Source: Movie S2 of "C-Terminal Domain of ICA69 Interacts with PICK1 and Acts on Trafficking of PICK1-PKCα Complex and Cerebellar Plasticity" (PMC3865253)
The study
The authors examine how ICA69, a BAR-domain protein, and its C-terminal part associate with PICK1, a protein that binds the kinase PKCα, and whether they affect where PICK1 and PKCα are located in cells. They also test effects on synaptic plasticity in cerebellar Purkinje cells.

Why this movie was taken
It belongs to the live-imaging tests in cultured HEK293T cells given 2 µM TPA, a drug that activates PKC. The cells were transfected with three constructs together: GFP-ICA69, mCherry-PKCα and CFP-PICK1. The movie is a single merged confocal view; GFP, mCherry and CFP presumably appear green, red and blue, but the display colours are not stated, and overlapping signals blend. Optical slice about 4 µm deep, cells kept at 37 °C, one scan every 3 min, 9 frames, clock at bottom left running from 0 to 24 min. Scale bar 10 µm. The exact moment of TPA addition relative to the clock is not stated.

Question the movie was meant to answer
When ICA69 is present, does the distribution of each of the three proteins between cytosol and plasma membrane change during TPA treatment, and how?

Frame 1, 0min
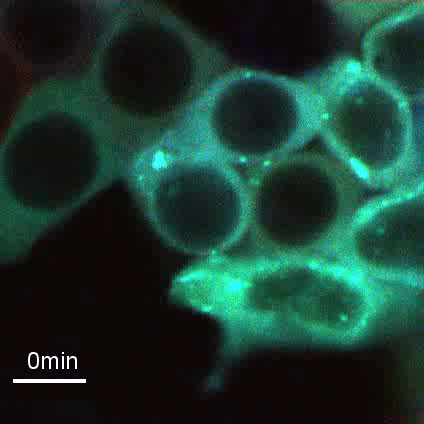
These HEK293T cells carry three tagged proteins whose partnerships may decide where a kinase goes. PKCα normally rests in the cytosol. TPA mimics diacylglycerol by binding its C1 domains, which anchors the kinase to the plasma membrane. PICK1 has a PDZ domain that binds the PKCα C-terminal tail and a BAR domain that senses curved membrane, so in other work it can travel with the activated kinase. ICA69 pairs with PICK1 through its own BAR domain, and in other work this pairing prevents PICK1 from forming homodimers (PMC3635858). The experiment asks whether PICK1 paired with ICA69 still follows PKCα to the membrane, or stays behind.

At clock 0 the proteins look mainly cytosolic. GFP-ICA69 and CFP-PICK1 signals blend through the cytoplasm and are largely kept out of the round nuclei. Expression is uneven: the cells at the left edge of the cluster are smooth and dimmer in both proteins, while the stronger expressers in the middle and on the right mostly also hold bright juxtanuclear clumps, rods and small puncta, probably BAR complexes on vesicles or overexpression aggregates. The bright rims are mostly thin cytoplasm squeezed around large nuclei, so they are not good evidence of membrane binding. mCherry-PKCα is faint, but in the central cells it follows the cytoplasm with no sharp line at the contacts, a resting pattern; some of that signal may be spill-over from the brighter tags. Whether TPA is already present is unknown.

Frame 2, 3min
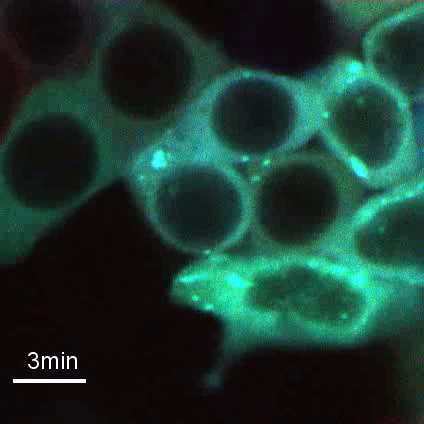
ICA69 and PICK1 have not visibly moved to the plasma membrane over these three minutes. Their blended signal still fills the cytoplasm up to the nuclear edge, with no sharpening at the free cell borders and no emptying of the interior. The smooth, dimmer cells at the left are also unchanged. mCherry-PKCα, faint as it is, keeps the same cytoplasmic pattern without a line at the contacts. In other work, a phorbol ester brings the related kinase γPKC to the membrane within about 10 min (PMC3978357), so it may simply be too early to see recruitment.

The assemblies are not all static. The juxtanuclear clumps of the central cells hold their places, but the compact clump beside the nucleus of the brightest cell, about 2 µm long, already looks more elongated and tilted. Some small puncta differ too: one beneath the rounded central cell sits just under 1 µm away, and another is now distinct at the tip of the brightest cell. These could be moving or reshaping membranes carrying the BAR proteins, but slight rotation or focus drift would look similar, so I would not call it a TPA response.

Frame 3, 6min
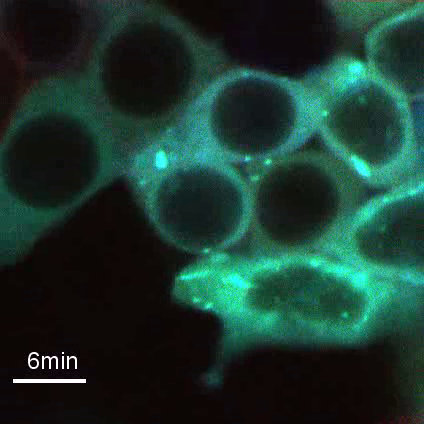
ICA69 and PICK1 are still held in the cytoplasm at 6 min. Their blended signal continues to fill the cell bodies up to the nuclear edge, and neither the smooth, dimmer cells nor the clump-bearing ones gain a sharp line at their free borders. The tip of the brightest cell now looks outlined, but this is not a membrane line: a rod lies along one edge and puncta along the other, while the diffuse protein between them has dimmed slightly.

The clump beside that cell's nucleus is drawing out into a rod, now about 3 µm long and narrower. BAR proteins may be coating a membrane tubule that is extending, or an existing rod may be turning into the slice. The small puncta beside the central cell and at the tip have barely moved, which weakens my earlier suggestion of mobile vesicles. They are probably tethered membranes or small aggregates, although three-minute sampling would miss movements out and back.

PKCα shows no convincing membrane gain yet: its faint signal at the contacts is much as at the start. So at this point nothing separates ICA69 retaining PICK1 from a kinase that has not yet responded.

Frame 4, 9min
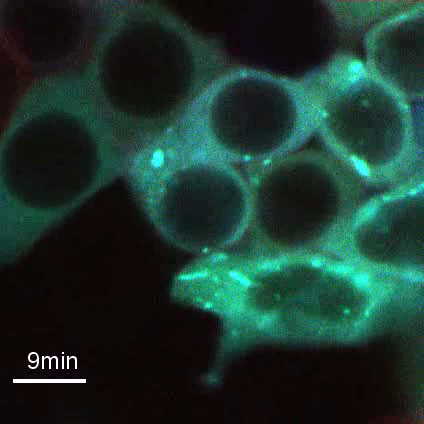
PKCα may be starting to move: mCherry is very slightly stronger along the contacts of the upper central cell than at 6 min. The gain is small, so it is only a hint of TPA recruitment. ICA69 and PICK1 show no matching change and remain cytoplasmic. Their blended signal still fills the cell bodies, and the smooth, dimmer cells show no line at their free borders. At the brightest cell's tip the edge rod and puncta stay bright while the diffuse protein between them dims a little further.

In the lower central cell, the left edge of the nuclear profile has drawn back by roughly 0.5–1 µm, exposing a wider band of cytoplasm. The nucleus may have shifted, or the slice may now cut it at another level. Either way, the rim's brightness there follows cytoplasmic thickness rather than membrane binding.

In the brightest cell, the former clump beside the nucleus is now a distinct rod about 3.5 µm long, with a faint tail toward the nucleus. It could be a lengthening membrane coated with BAR proteins, or a rod that has turned to lie within the slice.

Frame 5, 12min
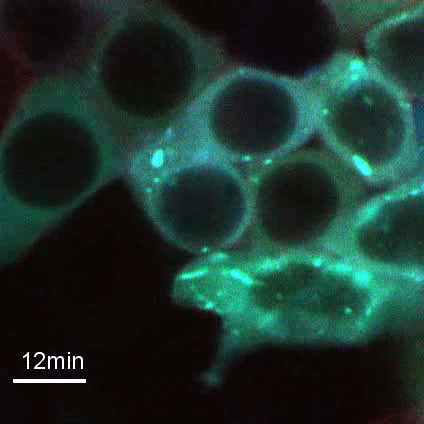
PKCα is probably beginning to collect at the plasma membrane. Compared with the start, mCherry is now stronger along the outlines of the upper central and right-hand cells, though still faint. ICA69 and PICK1 do not follow: their blended signal fills the cell bodies up to the nuclei, and the smooth, dimmer cells remain even out to their free borders. This fits ICA69 holding PICK1 back, though this movie has no cells without ICA69 for comparison.

The diffuse ICA69 signal is dimmer than at the start in both punctate and smooth cells, so bleaching or a focus change contributes. Against that falling background, two puncta are now distinct below the lower central cell's large clump. They may be BAR-protein-bearing vesicles or aggregates that are forming or entering the slice. In the same cell, the nuclear profile has widened back toward the left, so the 9 min retreat was mostly temporary.

At the brightest cell's tip, the apparent outline is still the rod and puncta along its edges, with the interior continuing to dim. The rod beside the nucleus has stopped lengthening, at about 3.5 µm.

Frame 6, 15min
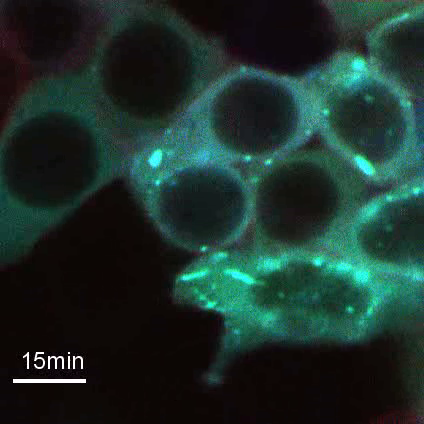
PKCα is now visibly gathering at cell borders. mCherry forms a line along the contact between the upper central cell and its upper-left neighbour, and it strengthens along the contact between the lower central cell and its neighbour. GFP-ICA69 and CFP-PICK1 do not rise at these borders and ICA69 dims there, so uncovering by the fading tags could exaggerate the line, but mCherry itself has increased. The kinase appears to be responding to TPA without drawing the ICA69–PICK1 pool along. That fits retention of PICK1 by ICA69 but cannot prove it without PICK1-only cells.

Inside the cells, ICA69 and PICK1 still fill the cytoplasm, evenly in the smooth, dimmer cells. In the brightest cell the diffuse pool keeps dimming while more puncta stand out. The rod beside its nucleus looks longer toward the tip, but a punctum now touches that end, which may account for the extra length. Puncta over the nuclear profiles could lie above or below the nucleus in a slice this thick. Below the lower central cell's clump, one punctum persists and its neighbour is fainter.

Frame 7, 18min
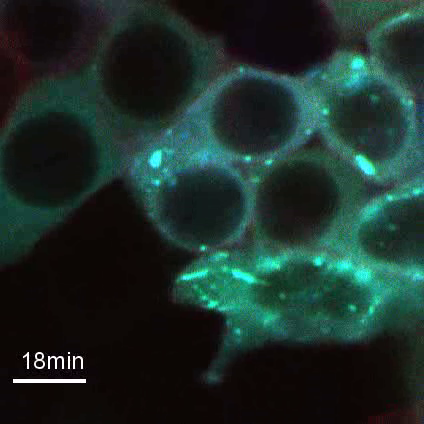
PKCα holds its place at the cell borders at 18 min: the mCherry outlines of the upper central and right-hand cells persist, and the border above the brightest cell is better marked. ICA69 and PICK1 still show no net shift to the plasma membrane. Their signal fills the cytoplasm, more dimly than before, and remains even in the smooth, dimmer cells. The kinase and the BAR-protein pool therefore have different distributions, although the cause is not tested in this movie.

In the brightest cell, the punctum that touched the tip-facing end of the rod beside the nucleus now lies separate from it. The rod alone measures about 3.5 µm, as it did at 12 min, so its apparent shortening by about 1 µm is probably the parting of two neighbouring structures rather than loss of rod. A piece breaking off the rod would look similar. Puncta in this cell continue to stand out from the dimming cytoplasm. One over the upper right cell's nuclear profile has shifted by just under 1 µm, perhaps carried by movement of the cell or nucleus.

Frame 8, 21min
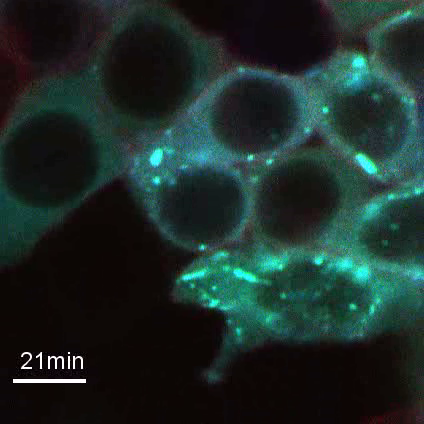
PKCα increases further at the cell borders at 21 min. mCherry is stronger along the contact between the two lower central neighbours and around the upper central cell, while ICA69 dims at the same places and PICK1 does not build up there. This points to growing membrane recruitment of the kinase rather than a change in all three proteins together. ICA69 and PICK1 stay inside the cells, still consistent with ICA69 holding PICK1 back, but without a PICK1-only comparison in this movie. The smooth, dimmer cells remain free of clear assemblies.

In the brightest cell, the rod beside the nucleus keeps its length and the punctum remains separate beyond its tip-facing end, so both look like stable structures. Nearby puncta, including those over the nuclear profiles, mostly hold their places but stand out more sharply from a dimmer cytoplasm. The proteins may be concentrating on fixed internal membranes or aggregates. Sharper focus could add to this contrast, and bleaching could thin the diffuse signal around them.

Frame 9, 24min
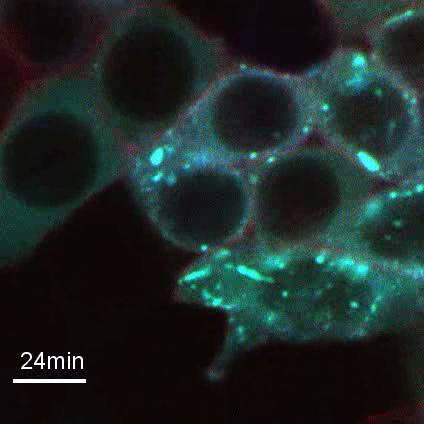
PKCα ends the recording clearly enriched at cell borders. mCherry forms continuous lines around the upper central cell, along the contact between the lower central cell and its neighbour, and on the border above the brightest cell. At several contacts it is about one and a half to nearly two times its starting level. ICA69 falls at these same borders and PICK1 stays level or falls, so the kinase has moved without visibly drawing the ICA69–PICK1 pool with it. A matching loss of PKCα from the cytosol cannot be read in this blend, so the recruited fraction remains unknown.

ICA69 and PICK1 remain inside the cells, but their pattern is at its most punctate. In the stronger expressers the diffuse signal is at its dimmest while puncta and rods stand out, and the smooth, dimmer cells stay even. Condensation onto internal membranes or aggregation would fit, though bleaching and sharper focus probably contribute. In the brightest cell, the rod keeps its length of about 3.5 µm, and its tail toward the nucleus is now crisp.

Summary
PKCα normally rests in the cytosol until diacylglycerol, mimicked by TPA, anchors it to the plasma membrane. PICK1 can bind the kinase through its PDZ domain and pairs with ICA69 through BAR domains, so ICA69 could decide whether PICK1 follows.

At 0 min, all three proteins look mainly cytoplasmic, and ICA69 and PICK1 are largely excluded from nuclei; strong expressers already hold clumps. mCherry-PKCα then gathers at cell borders: a hint at 9 min, outlines by 12–15 min and the strongest lines at 24 min, when several contacts carry about one and a half to nearly two times their starting signal. ICA69 falls at these contacts and PICK1 stays level or falls, so the kinase separates from the BAR-protein pool.

Meanwhile, in strong expressers, puncta and rods stand out as the diffuse pool dims, steadily through the movie. Smooth cells also lose roughly a quarter of their ICA69 signal, so bleaching or focus explains part of the dimming. The brightest and right-hand cells lose more, about 35–40% or above, which leaves room for condensation onto internal membranes or aggregation.

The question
The movie answers it qualitatively. PKCα moves to the plasma membrane gradually, best seen by comparing its signal at 0, 12 and 24 min; a matching cytosolic loss is not readable. ICA69 shows no net move to the membrane. PICK1 appears to behave the same, though a small membrane fraction could be hidden in the blend. Both remain inside the cells and become more punctate. In the companion recording of GFP-PICK1 with PKCα and no added ICA69 (Movie S1), PICK1 lines a cell contact together with PKCα from about 9 min and strengthens there, so the absence of a PICK1 line here supports retention by ICA69. These are a few cells in separate recordings. Separate channels, the TPA time and matched expression are needed to establish the cause.

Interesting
1. ICA69 and PICK1 shift from diffuse toward punctate in strong expressers; countable bright puncta roughly double. TPA might promote their binding to vesicles, or complexes might simply aggregate. Confidence is moderate for the pattern and low for the cause, because bleaching and sharper focus also raise contrast. Compare vehicle and an inactive phorbol ester using z-stacks, with endosome and Golgi markers.

2. Clear puncta are absent from the smooth cells at the left throughout. These cells are dimmer in both ICA69 and PICK1, with a similar ratio of the two signals, so assembly may require enough total protein rather than PICK1 specifically. Confidence is moderate for the association and low for the cause. Titrate each protein separately, and test BAR mutants that cannot pair or bind lipid.

3. In the brightest cell, a compact clump about 2 µm long at 0 min becomes a rod about 3.5 µm long by 9 min and then keeps that length; a punctum touching its end at 15 min makes it look briefly longer. BAR proteins might be shaping a membrane tubule, but rotation into the slice is possible. Confidence is low. Use fast volumetric imaging with a membrane dye, then correlative electron microscopy.

